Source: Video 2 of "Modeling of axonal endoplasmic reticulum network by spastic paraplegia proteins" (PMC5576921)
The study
The authors ask whether proteins of the reticulon and REEP families, which have hairpin domains that insert into endoplasmic reticulum (ER) membrane, help organise the ER in axons. They compare control and mutant third-instar Drosophila larvae, dissected and imaged live.

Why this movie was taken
It is a photobleaching (FRAP) recording from a triple mutant lacking Rtnl1, ReepA and ReepB (label: Rtnl1- ReepA- ReepB-). CG9186::GFP, a lipase that localises to ER, is expressed with m12-GAL4 in two adjacent motor axons and appears white on black. It is a single panel and a single focal plane. Two white arrows at the start mark a site in one axon; the bleached region (12 × 4 µm) lies immediately distal to it. Which side of the image is distal is not stated. A few pre-bleach images (about 2 s) are followed by bleaching with 488 nm laser, then one image every 5 s for 200 s, with a printed clock. Scale bar 10 µm.

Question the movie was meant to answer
After bleaching, does fluorescence change in the bleached stretch of each axon, and if so where, from which direction and how fast?

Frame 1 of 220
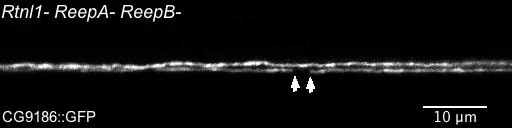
Two neighbouring motor axons run side by side, each carrying smooth ER marked by CG9186::GFP. In other work, axonal ER is a few narrow tubules running lengthwise, largely continuous from cell body to terminal, so that membrane proteins, lumenal contents and perhaps calcium signals can spread locally without vesicle transport. Reticulons and REEPs insert hairpins into the cytosolic face of the membrane and help curve it into tubules. This larva lacks Rtnl1, ReepA and ReepB, so tubules may be fewer, larger or more easily interrupted.

Before bleaching, ER still extends along both axons, so losing these proteins has not abolished axonal ER. It is uneven, with brighter stretches that probably hold more or wider tubules. Between the arrows, one axon's marker drops to near background for about 2.5 µm and resumes beyond, while its neighbour's ER passes the same level unbroken. The gap could be a true break, or a tubule too thin, too poor in marker or out of this single focal plane.

Bleaching just distal to the gap will test this. Unbleached protein moving along continuous membrane should refill the stretch from both ends; a real break should block entry from the gap side. The neighbouring axon, if bleached too, serves as an internal control.

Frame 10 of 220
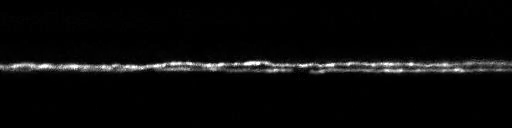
The ER in both axons is essentially unchanged over these pre-bleach images. The interrupted axon still lacks detectable CG9186::GFP across the same stretch of about 2.5 µm, with the ends of its ER on either side in place, and the neighbour's ER still runs past it unbroken. No tubule visibly extends into the gap or retracts from it. The brighter stretches also stay put, so they look like local differences in ER amount or shape rather than vesicles in transit, which could move a micron or more in a second or two.

This stability makes random signal dropout or a passing fluctuation less likely to explain the gap. The pre-bleach period is only about 2 s, though, so slower remodelling is not excluded, and a very thin or out-of-focus tubule would look just as steady. Neither axon has visibly been bleached yet, so continuity remains untested.

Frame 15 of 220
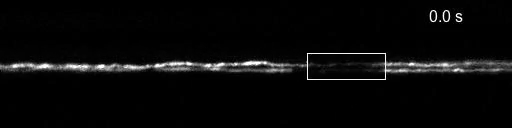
The laser has now destroyed most of the CG9186::GFP fluorescence in a 12 µm stretch of both axons, so each now has a dark segment of ER flanked by unbleached protein, and the neighbour can serve as the control. The ER itself is presumably still there: the neighbour keeps a faint trace along its usual course, and the interrupted axon an even weaker one. Since bleaching was placed distal to the gap, this orientation identifies the cell-body side as the gap side.

The interrupted axon's ER still ends short of the bleached zone, so its unbleached proximal protein would have to cross the gap to enter. The neighbour's ER reaches the proximal edge, though it has dimmed there, from stray bleaching or exchange with bleached protein. At the distal edge, about 2 µm of the neighbour, and more weakly of the interrupted axon, is brighter than the centre. This may be early diffusion or incomplete bleaching; a single time point cannot separate them.

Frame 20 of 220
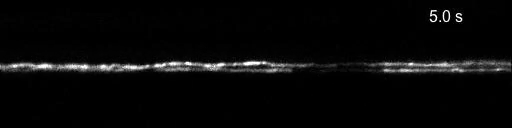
Unbleached CG9186::GFP is already moving into the neighbour's bleached ER, and from both ends. Five seconds after bleaching, its marker is clearly brighter over the first few microns from the proximal edge and again near the distal edge, while the middle has gained least. Recovery that is strongest at the edges is what exchange along continuous membrane should produce. A few microns in 5 s is plausible for a protein diffusing in ER membrane, whereas new synthesis would probably be slower and not favour the edges.

The interrupted axon is recovering much less. Its marker has risen modestly toward the distal edge, but the gap remains dark and no bright front enters from the cell-body side. A faint trace inside the bleached stretch is slightly clearer, but it was partly visible before and is close to noise. This early asymmetry fits a break or severe constriction at the gap, though one interval cannot exclude slow entry through a thin tubule.

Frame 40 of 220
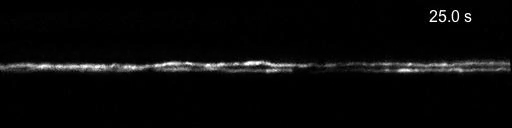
Both axons keep refilling, but the interrupted one does so only from its distal side. At 5 s its CG9186::GFP ended in a sharp step at the distal edge. By 25 s that step has softened into a gradient reaching several microns toward the gap, dimmest farthest in, as expected if unbleached protein diffuses proximally along surviving ER. The ER beyond the gap is therefore continuous with distal ER.

On the cell-body side, the bright ER still stops abruptly at the gap. No marker extends across it and no gradient builds just beyond, despite a nearby unbleached supply. This strengthens the case for a break or a severe constriction, though slow leakage below detection remains possible.

The neighbour has gained from both ends and its dim middle is narrowing, so nearly the whole stretch now carries visible, though still uneven, marker. Spread over several microns in 20 s fits membrane diffusion; the gradual gradient makes bulk ER movement less likely.

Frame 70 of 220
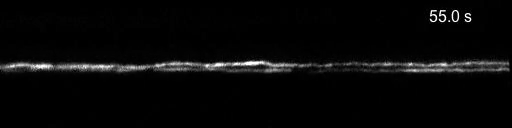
Both axons are still refilling, more slowly, as expected once diffusion has flattened the steep initial gradients. The neighbour's ER now carries CG9186::GFP as a nearly continuous line through the bleached stretch, but at only about 40% of its pre-bleach level and clearly dimmer than its flanks, so exchange is unfinished. The interrupted axon is at about 30%; its ER on the cell-body side still ends abruptly at the gap, with no marker crossing, and the trace beyond rises mainly in its distal third.

Just outside the distal bleach edge, the interrupted axon's bright ER has lost marker, so its bright end now lies about 3 µm farther distally. Loss of unbleached protein into the depleted ER can explain this. From 50 s, however, the same axon brightens about 6–9 µm beyond the bleach, while the neighbour alongside does not. Diffusion toward the bleached ER would not add marker there, and a shared focus change fits poorly, so an ER tubule or segment has probably extended or slid distally.

Almost a minute without detectable proximal entry makes a freely conducting but unseen tubule less likely. A very slow leak remains possible.

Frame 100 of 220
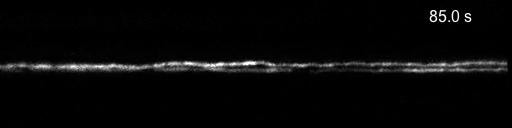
The neighbour's ER is still taking in CG9186::GFP. Its bleached stretch climbs from about 40% to about 50% of the pre-bleach level, most strongly in the third nearest the cell body, while its flanks dim slightly. Unbleached protein therefore continues to enter along continuous membrane, with the gradient shrinking.

The interrupted axon barely gains over the same half minute. Its ER beyond the gap remains a thin line, a little stronger in the distal third, and the gap stays dark. The end of the ER on the cell-body side weakens, but no matching rise appears just across the gap, and the neighbour's proximal ER weakens too, so imaging bleaching or a small focus change explains this better than leakage.

The ER itself is not static. Beyond the bleach, the interrupted axon's brighter segment now ends sharply about 9 µm out. In the neighbour, proximal to the gap, the edge of a brighter stretch creeps toward the cell body at about 0.2 µm/s. Sharp, steadily moving edges are more likely tubules sliding or extending than protein diffusing. Neither edge of the gap visibly grows toward the other, so this movement is not repairing the interruption by 85 s.

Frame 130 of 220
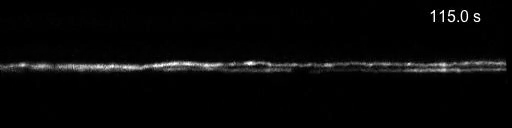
The neighbour's bleached ER reaches a plateau, at roughly 55% of its pre-bleach signal by about 105–115 s. Its flanks have dimmed as well, so its marker is probably close to evened out and net diffusion is small. The interrupted axon stays near 30%. CG9186::GFP still stops abruptly at the gap's cell-body side, and the line beyond is now almost even, slightly stronger only in its distal third. Nearly two minutes without visible filling from the proximal side tightens the limit on any leak, and neither ER end grows across.

Well distal to the bleached stretch, a bright spot in the interrupted axon, present since before bleaching, keeps its place about 11 µm out. It is more likely a local tubule swelling, fold or junction than a moving vesicle. The brighter segment just proximal to it draws back by 95–100 s, then its end advances again by 115 s and comes level with a stable bright spot in the neighbour.

Toward the cell body, where the axons overlap, two edges of brighter ER that have been approaching from either side meet by about 115 s, closing a dim stretch between them. ER tubules can apparently move along these mutant axons and refill a thin stretch, while the gap stays open.

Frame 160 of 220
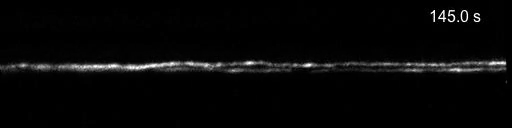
The gap still blocks CG9186::GFP in the interrupted axon, now 145 s after bleaching. ER on its cell-body side has dimmed with repeated imaging but still runs up to the break, while the thin line beyond stays dim and almost even, with no clear further gain. Neither end grows across. The neighbour's stretch remains continuous. At 145 s alone, a compact bright spot appears in the neighbour beside the gap, and another in the interrupted axon about 9 µm proximal to it; one time point cannot distinguish vesicles passing through from local ER rearrangement.

Well distal to the bleach, the interrupted axon's brighter ER moves on. The old spot strengthens from about 130 s and the bright stretch extends several microns distally from it. At 140 s the part behind it dims abruptly, as if the trailing end of a tubule had passed. The neighbour brightens farther along only from about 140 s. These changes are out of register, so a shared focus shift explains them poorly; tubules are probably sliding or extending distally, though local tilting remains possible. ER can thus be redistributed along this axon without the gap being repaired.

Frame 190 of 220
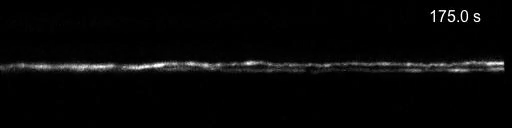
The ER has begun to move at the proximal edge of the gap. Its end advances about 0.8 µm at 155–160 s, partly draws back at 165 s, then advances again, and at 175 s reaches about 2 µm into the gap, leaving only about 0.5 µm of dark space. The new stretch carries as much CG9186::GFP as the ER behind it, so it looks like a tubule pushing forward, though one shifting into focus is possible. The dim ER beyond shows no rise, so nothing indicates that protein is passing through. The neighbour remains continuous.

Farther toward the cell body, where the axons overlap, a short stretch of bright ER dims gradually from about 150 s and sharply at 170 s, leaving brighter ER on both sides. Tubules there are probably thinning or sliding away, though local tilting is possible and the overlap hides which axon is involved. The stretch was also dim soon after bleaching, so this is not evidence of a second break.

Well distal to the bleach, the interrupted axon's bright stretch extends farther distally, and by 175 s part of it has dimmed again, which fits ER still moving along this axon. The spots beside and proximal to the gap are gone by 150 s, so they were transient.

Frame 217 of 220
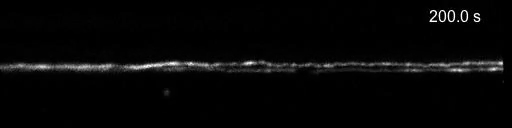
The break outlasts the recording. The ER that pushed into the gap at 175 s holds there for about 10 s without visibly joining the distal ER, then draws back. By 195–200 s a clear dark space again separates the two ends, with the proximal end about 0.6 µm beyond its original place. The advance lasted several images, so it is better read as a tubule extending and retracting than as a passing flicker, although a focus change is not excluded.

Beyond the gap, the interrupted axon's ER stays thin, dim and almost even, at about 30% of its pre-bleach signal, with no rise on the gap side even while the two ends were closest. The neighbour remains continuous at about half. In 200 s, then, protein entered the neighbour from both ends but the interrupted axon detectably only from its distal side; about half of each axon's gain came in the first 25 s and nearly all by about 100 s. This supports a physical discontinuity, although a very slow leak cannot be excluded.

Toward the cell body, the dim stretch persists but still carries marker, so it is not a demonstrated break. Distally, the interrupted axon's bright patch holds its place, probably a stable local accumulation of ER.

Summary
Axonal ER normally forms narrow, lengthwise tubules through which membrane proteins can spread. In this larva lacking Rtnl1, ReepA and ReepB, ER still runs along both motor axons, but one has a gap of about 2.5 µm in CG9186::GFP before bleaching, while its neighbour passes the same level unbroken. Bleaching darkened both axons just distal to the gap. By 5 s unbleached protein was entering the neighbour's ER from both ends; about half of its gain had come by 25 s, and it levelled off at roughly 55% of its pre-bleach signal by 105–115 s, with its flanks also dimming. The interrupted axon refilled weakly, to about 30%, and only from its distal side. The ER on the cell-body side kept ending at the gap, apart from a small advance at 155–160 s and a larger one at 175–185 s that came within about 0.5 µm of the far end and then withdrew. The break was still visible at 200 s. The mutant ER thus still conducts protein where continuous, but probably not across this gap, and brighter ER stretches move along both axons meanwhile.

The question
Yes, fluorescence recovers in both axons, but by different routes. The neighbour recovers from both ends, visibly by 5 s (frame 20), about half by 25 s (frame 40), and reaches a plateau by 105–115 s (frame 130). The interrupted axon recovers less, as a gradient from the distal side that is almost flat by 115 s (frames 20–130), with no detectable entry across the gap through 200 s (frames 160 and 217). The movie answers direction and approximate timing clearly for this pair. It answers physical continuity only partly: a break is best supported, but one focal plane cannot exclude a very slow leak. The wild-type recording from the same study (Video 1) shows both axons continuous across the bleached site, but one pair of axons per genotype cannot attribute the gap to the mutations.

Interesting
1. The gap persists for 200 s with no lasting bridge, although ER from the cell-body side pushes most of the way across at 175–185 s and withdraws by 195 s. Tubules may attempt repair but fail to fuse. Persistence is fairly certain; attempted repair is a guess. In other work Rtnl1 promotes ER fission and atlastin opposes it by fusion (PMC6876568), so a gap without Rtnl1 needs another cause than Rtnl1-driven fission. Longer volumetric imaging, with and without atlastin, could test it.

2. ER moves while the gap stays open. Distal to the bleach, the interrupted axon's brighter stretch extends distally from about 50 s and again after 120 s, and its trailing part dims abruptly at 140 s; a spot present from the start strengthens from about 130 s. Proximally, an edge of brighter ER in the neighbour moves toward the cell body at about 0.2 µm/s. I am fairly sure these are local movements, but not whether they are sliding tubules. In another triple-mutant recording (Video 4) a length of ER moves distally, closing one gap and opening another; a moving edge also appears in the wild-type recording, so movement itself need not be a mutant effect. A second ER marker with a cytosolic or plasma-membrane marker would distinguish ER movement from axon tilting.

3. Toward the cell body, ER where the axons overlap dims from about 150 s, sharply at 170 s, and remains weak. It might be an interruption beginning to form, but it was dim earlier too, and tubule sliding or focus drift is equally plausible. Volumetric imaging with separately labelled axons, then FRAP there, would test this.

